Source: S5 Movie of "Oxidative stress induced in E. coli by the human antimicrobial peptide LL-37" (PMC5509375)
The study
The authors use single-cell, time-lapse fluorescence microscopy of live E. coli to study how antimicrobial peptides, mainly the human peptide LL-37, act on the cells, following membrane permeabilization and oxidative species under different growth conditions.

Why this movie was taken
It is a two-colour recording that follows two reporters in the same cell. A single E. coli MG1655 cell expressing the peroxidase APEX2 in its cytoplasm from a plasmid grows with oxygen at 30°C in a flow chamber. At t = 0, flow of 4 µM LL-37 (the aerobic minimum inhibitory concentration), 10 µM Amplex Red and 5 nM Sytox Green begins. Left, green: Sytox Green, a DNA stain that fluoresces after crossing both membranes and binding chromosomal DNA. Right, red: resorufin, the fluorescent product made when APEX2 reacts Amplex Red with hydrogen peroxide. Printed clock from -5.0 to 29.9 min; 6 s per imaging cycle, 50 ms exposures. No scale bar; camera pixels were about 110 nm, but whether the movie was rescaled is not stated.

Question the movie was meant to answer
Do the green and red signals change in this cell after LL-37 is added, and if so, when and where, relative to each other?

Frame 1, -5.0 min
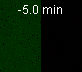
The subject is one E. coli cell, enclosed by an outer membrane with a lipopolysaccharide surface, a thin periplasm with its peptidoglycan wall, and a cytoplasmic membrane that carries the respiratory chain. In aerobic growth, flavoenzymes leak some electrons to oxygen, forming superoxide and hydrogen peroxide, which catalases and the peroxidase Ahp normally hold at very low levels; in steadily aerated cells the intact respiratory chain appears not to be the main source [PMC11495604]. LL-37, a cationic amphipathic peptide, is known from other work to bind the anionic surface and permeabilize both membranes [PMC6338858].

Two reporters will follow that attack. Sytox Green is kept out by an intact envelope, so its signal on the nucleoid would report that both membranes have been breached. Cytoplasmic APEX2 uses hydrogen peroxide to turn Amplex Red into resorufin, so resorufin would report peroxide inside the cell, provided the substrate gets in. Their order can show whether oxidative stress precedes or follows permeabilization of the cytoplasmic membrane.

Five minutes before the peptide arrives, no cell stands out in this single image: the Sytox channel shows near-even background, and the resorufin channel is dark. Because both dyes arrive with LL-37 at time zero, this sets the baseline but does not yet test membrane integrity or peroxide level. The cell is presumably growing, though nothing here shows it.

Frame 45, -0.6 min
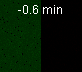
Before LL-37 arrives, the cell gives off a very weak fluorescence of its own in the Sytox channel. It is too faint to see in one image, but averaging the first five minutes brings out an even rod without nucleoid lobes. No dye is present yet, so flavins are a likely source. It stays steady under repeated illumination, and the resorufin channel shows no matching rod.

This gives a useful baseline: the cell is already in view, its own glow is spread along the whole body, and it is not brightening. A later signal that concentrates on two nucleoids, or rises well above this level, can therefore be credited to the arriving peptide and dyes rather than to drift or light-induced autofluorescence.

The baseline does not show that the cell is free of peroxide or that its membranes are sealed, since neither Amplex Red nor Sytox Green is there yet to report. Nor does it rule out that light acts together with Amplex Red once the substrate is present. The cell is probably still respiring and growing, but its outline is too faint here to measure growth.

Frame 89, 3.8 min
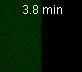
Almost four minutes after the flow switched, the cell itself shows no response, although the new solution has already reached it. Its faint glow in the Sytox channel remains an even rod with no nucleoid lobes, so the cytoplasmic membrane has probably not yet been opened enough for Sytox Green to reach the DNA. Sytox must cross both membranes, so this silence says nothing about whether the outer one is already damaged.

The surrounding medium brightens by a tiny but steady step in the resorufin channel within about the first minute, then stays nearly level to this point. That fits prompt arrival of Amplex Red carrying a trace of resorufin, so slow delivery is unlikely to explain the lag. LL-37, which travels in the same flow, is probably accumulating on the lipopolysaccharide. In other work with LL-37 at this concentration, cells stopped elongating within two minutes, well before their cytoplasmic membrane opened [PMC6338858]; growth cannot be followed here.

The missing resorufin in the cell means either that cytoplasmic peroxide is still held low by Ahp and catalase, or that too little Amplex Red has entered for APEX2 to report it.

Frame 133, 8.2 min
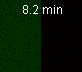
The cell still gives no response of its own eight minutes after the flow switched: its faint glow in the Sytox channel has dimmed slightly since the start rather than risen, and no nucleoid lobes have appeared. Its cytoplasmic membrane has therefore probably kept Sytox Green out, or let in too little to see. Since the solution arrived promptly, the delay belongs to the cell and fits LL-37 slowly building up on and crossing the outer membrane, although the peptide is not labelled here. In other work with the same dose, different cells were breached at about 4 to 10 min [PMC6338858], so a lag of this length is ordinary.

The medium around the cell has begun to gain resorufin, roughly doubling its very weak signal since 4 min, still evenly and without a rod-shaped peak. Something beyond this cell is probably starting to make product.

The quiet cell still cannot separate well-scavenged peroxide from poor Amplex Red entry. Resorufin can also leak out and be washed away, so slow production at the normal aerobic peroxide level might go unseen. Neither reporter has come first.

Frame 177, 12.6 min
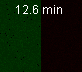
The cell still shows no nucleoid staining by Sytox Green at 12.6 min, so its cytoplasmic membrane probably remains a barrier, while the resorufin haze around it is growing at an accelerating pace. The haze has risen about fourfold since 8 min, becoming plain to the eye from about 10 min, and it has roughly doubled every two minutes. No cell outline stands out within it, so this is not evidence of peroxide reacting with APEX2 inside this cell.

A plausible source is neighbouring or upstream cells. In other work most cells given this dose of LL-37 were breached by about 10 min, and essentially all by 15 [PMC6338858]; if more APEX2 cells nearby are giving way, the resorufin they release would accumulate in just this way. This cell could also be leaking product, though a local source should give a signal centred on it.

Light could contribute too: illuminated resorufin can oxidise further Amplex Red, so its amount multiplies [PMC7954804]. An even haze does not separate these sources. Late arrival of the solution does not fit, because the first trace came within a minute of the switch.

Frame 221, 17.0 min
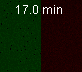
The cell's surroundings keep gaining resorufin, while the cell itself still shows neither reporter. Sytox Green marks no nucleoid, and no rod-shaped excess of resorufin rises above the haze, so the cytoplasmic membrane has probably kept its barrier through 17 min. That makes this a late cell: in other work at the same dose essentially all cells were breached by 15 min [PMC6338858].

The haze rises fastest at about 13 to 14 min and by 17 min has slowed to roughly half that rate. An acceleration followed by a slowing would fit a wave of cells elsewhere in the chamber giving way to LL-37, making resorufin and losing it to the medium. Those cells are out of view, so this remains a guess. Light-driven oxidation of Amplex Red, which also follows an S-shaped course in a closed well [PMC7954804], is not excluded.

This cell could be making and leaking some resorufin too: light from the deep layer of medium above a cell less than a micrometre thick could hide a weak cytoplasmic signal. The order of peroxide burst and membrane breach in this cell is still undecided.

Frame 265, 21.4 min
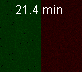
The cell's barrier is probably beginning to fail slightly, although it has not given way. From about 19 min, its faint glow in the Sytox channel strengthens and, for the first time, gathers into two lobes along the rod. No single image shows this clearly; it emerges when a few minutes are averaged, and the earlier glow was even along the cell. A trickle of Sytox Green onto two nucleoids is the likeliest reading, though a change in the cell's own fluorescence cannot be excluded.

No rod-shaped resorufin signal accompanies this trickle above the haze. If the cytoplasmic membrane is already leaking a little, that leak has not produced a peroxide signal large enough to see, or the product escapes as fast as it forms.

The resorufin haze keeps climbing at a nearly steady rate of about half its fastest pace, so resorufin supply continues but is not accelerating. Late-breached cells elsewhere could supply it, as could oxidation of Amplex Red by light or in the reservoir. A cytoplasmic peroxide burst large enough to stand out has not appeared, and the order of the two events remains undecided.

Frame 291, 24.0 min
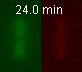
LL-37 has now breached this cell's cytoplasmic membrane. Between 23.2 and 23.3 min, within one imaging cycle, Sytox Green jumps well above the faint lobed glow and then brightens on two lobes, probably two nucleoids. Two lobes are usual in growing E. coli [PMC6338858] and do not by themselves mean imminent division. Both lobes light up together, so a slight leak seems to have given way abruptly to a large opening. Where the breach began is not resolved.

Resorufin rises above the haze in the cell at 23.2 to 23.3 min, the same one or two cycles, and is plain by 24.0 min. It fills the rod across the gap between lobes, and one half of the cell is slightly brighter in resorufin while the other is brighter in Sytox, so it is not simple bleed-through from stained DNA. No burst of resorufin is visible in this cell before the breach, and the signals start too close together to order.

The likeliest source is peroxide reacting with APEX2 inside. Peptide disturbance of respiration may be raising peroxide, but easier Amplex Red entry or weakened scavenging could also contribute. Resorufin merely leaking in from the medium should not exceed the haze unless it is bound.

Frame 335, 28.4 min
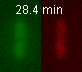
The breached cell keeps taking up Sytox Green and building resorufin for minutes after the membrane fails. Sytox on the DNA roughly doubles between 24.0 and 26 min, then holds, with both nucleoid lobes in place; the display compresses bright values, so the increase looks smaller than it is. The plateau suggests dye entry and DNA binding have come into balance with loss.

Resorufin also reaches half its final level at about 24.2 min but takes longer to finish, climbing until about 27.5 min and then holding. It fills the rod across the gap between nucleoids. The surrounding haze rises only by about a tenth and levels off near 27 min, so the cell is the local source.

Holding resorufin well above the medium through a permeabilized envelope requires continuing production, binding inside, or both. It also suggests that much of the APEX2 remains in the cytoplasm, though the enzyme itself is not labelled. The later plateau could mean production now matches escape, or that peroxide supply or APEX2 activity is falling. Continued production would fit a peptide-disturbed respiratory chain leaking electrons to oxygen, but failed scavenging or easier substrate entry remains possible.

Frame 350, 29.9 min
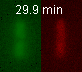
The breached cell now holds its resorufin while losing a little Sytox signal. From about 28.5 min the Sytox fluorescence falls by roughly an eighth, equally over both nucleoid lobes and without blurring, while resorufin in the cell and the haze around it stay level. Bleaching now outrunning dye supply, some dye loss, or a small change in illumination could explain this; the movie does not separate them. The lobes keep their shape, so the chromosomal DNA has not visibly dispersed and the cell has not burst.

Bound dye does not by itself show that the breach is still open, but in other work with LL-37 kept flowing, E. coli still admitted a related Sytox dye at once after an hour [PMC6338858].

Resorufin still fills the rod above the haze. Production balancing escape would explain this, but so would product bound inside after the reaction slowed.

Over the whole movie, the cell held LL-37 off for about 23 min, with a slight hint of leakage from about 19 min, then showed strong DNA staining and cytoplasmic resorufin within about 12 seconds of each other. Peroxide chemistry thus became detectable with the breach, but whether the breach raised peroxide or simply admitted more Amplex Red remains open.

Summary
LL-37 must cross the lipopolysaccharide-covered outer membrane of *E. coli* before it can breach the cytoplasmic membrane. Sytox Green reports that breach by staining DNA, while cytoplasmic APEX2 turns Amplex Red and hydrogen peroxide into resorufin. Before the peptide, averaging shows the cell as a faint, even rod in the Sytox channel, probably its own fluorescence. The dye solution reached it within about a minute, but no DNA staining appeared for about 19 min, so the cytoplasmic membrane probably held while unlabelled peptide accumulated. Resorufin haze meanwhile grew evenly around the cell, fastest at 13-14 min, from a source that remains unknown. From about 19 min the glow gathered weakly into two lobes, probably a trickle of Sytox onto the nucleoids.

At 23.2-23.3 min Sytox jumped and resorufin began to rise in the cell. Sytox doubled from 24.0 to 26 min, held, then fell by roughly an eighth after about 28.5 min. Resorufin climbed until about 27.5 min and then held. The breach probably admitted Amplex Red, raised peroxide by disturbing respiration, or both. The cell kept its rod shape and its DNA did not visibly disperse.

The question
Yes, both signals change after LL-37 arrives, and the movie answers this clearly for this cell. Frames to 21.4 min show no cellular response by eye. At 23.3 min both signals are above their backgrounds; at 24.0 min both are plain. They start within one or two 6-s cycles of each other, Sytox over two nucleoid lobes and resorufin more continuously through the cytoplasm. Half-maximum comes at about 24.1 min for Sytox and 24.2 min for resorufin, but resorufin takes longer to finish (24.0 against 28.4 min).

The exact order at onset is not resolved, because the two channels start too close together, detection limits differ and haze could mask weak early resorufin. The weak lobes from about 19 min suggest that a slight leak came first. Cause is not answered: substrate entry and peroxide production are not separated. In a companion recording of another cell, CellROX fluorescence rose about ten minutes before Sytox Orange, so absence of early resorufin here does not show absence of early oxidation.

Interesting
1. Haze rose for more than 20 min before the cell lit up. Peptide-stressed cells elsewhere may release resorufin: in other work with this dose essentially all cells were breached by 15 min [PMC6338858], and in a companion recording of another APEX2 cell the haze peaked near 14 min and then fell, as a passing wave of product would. Light-driven oxidation, which multiplies resorufin [PMC7954804], is also possible. My confidence in neighbouring cells is moderate. Test: image a cell-free chamber, cells without APEX2, and wider fields, with and without LL-37.

2. Resorufin stayed above the haze after the envelope was breached. Continued production or binding inside could explain this, and I am confident only of the retention. Test: wash out Amplex Red, or add catalase (which may enter poorly), and follow the decay; calibrate with added resorufin in permeabilized cells.

3. Two weak lobes appeared about four minutes before the abrupt breach. A slow leak preceding the main failure would explain this, but a change in the cell's own fluorescence could mimic it; my confidence is moderate to low. Both lobes then lit together, so one breach could serve a shared cytoplasm. Two lobes are usual in growing cells [PMC6338858] and do not fix the cell-cycle stage. Test: repeat with longer exposures and brighter Sytox in many cells, with a no-Sytox control and a membrane marker.

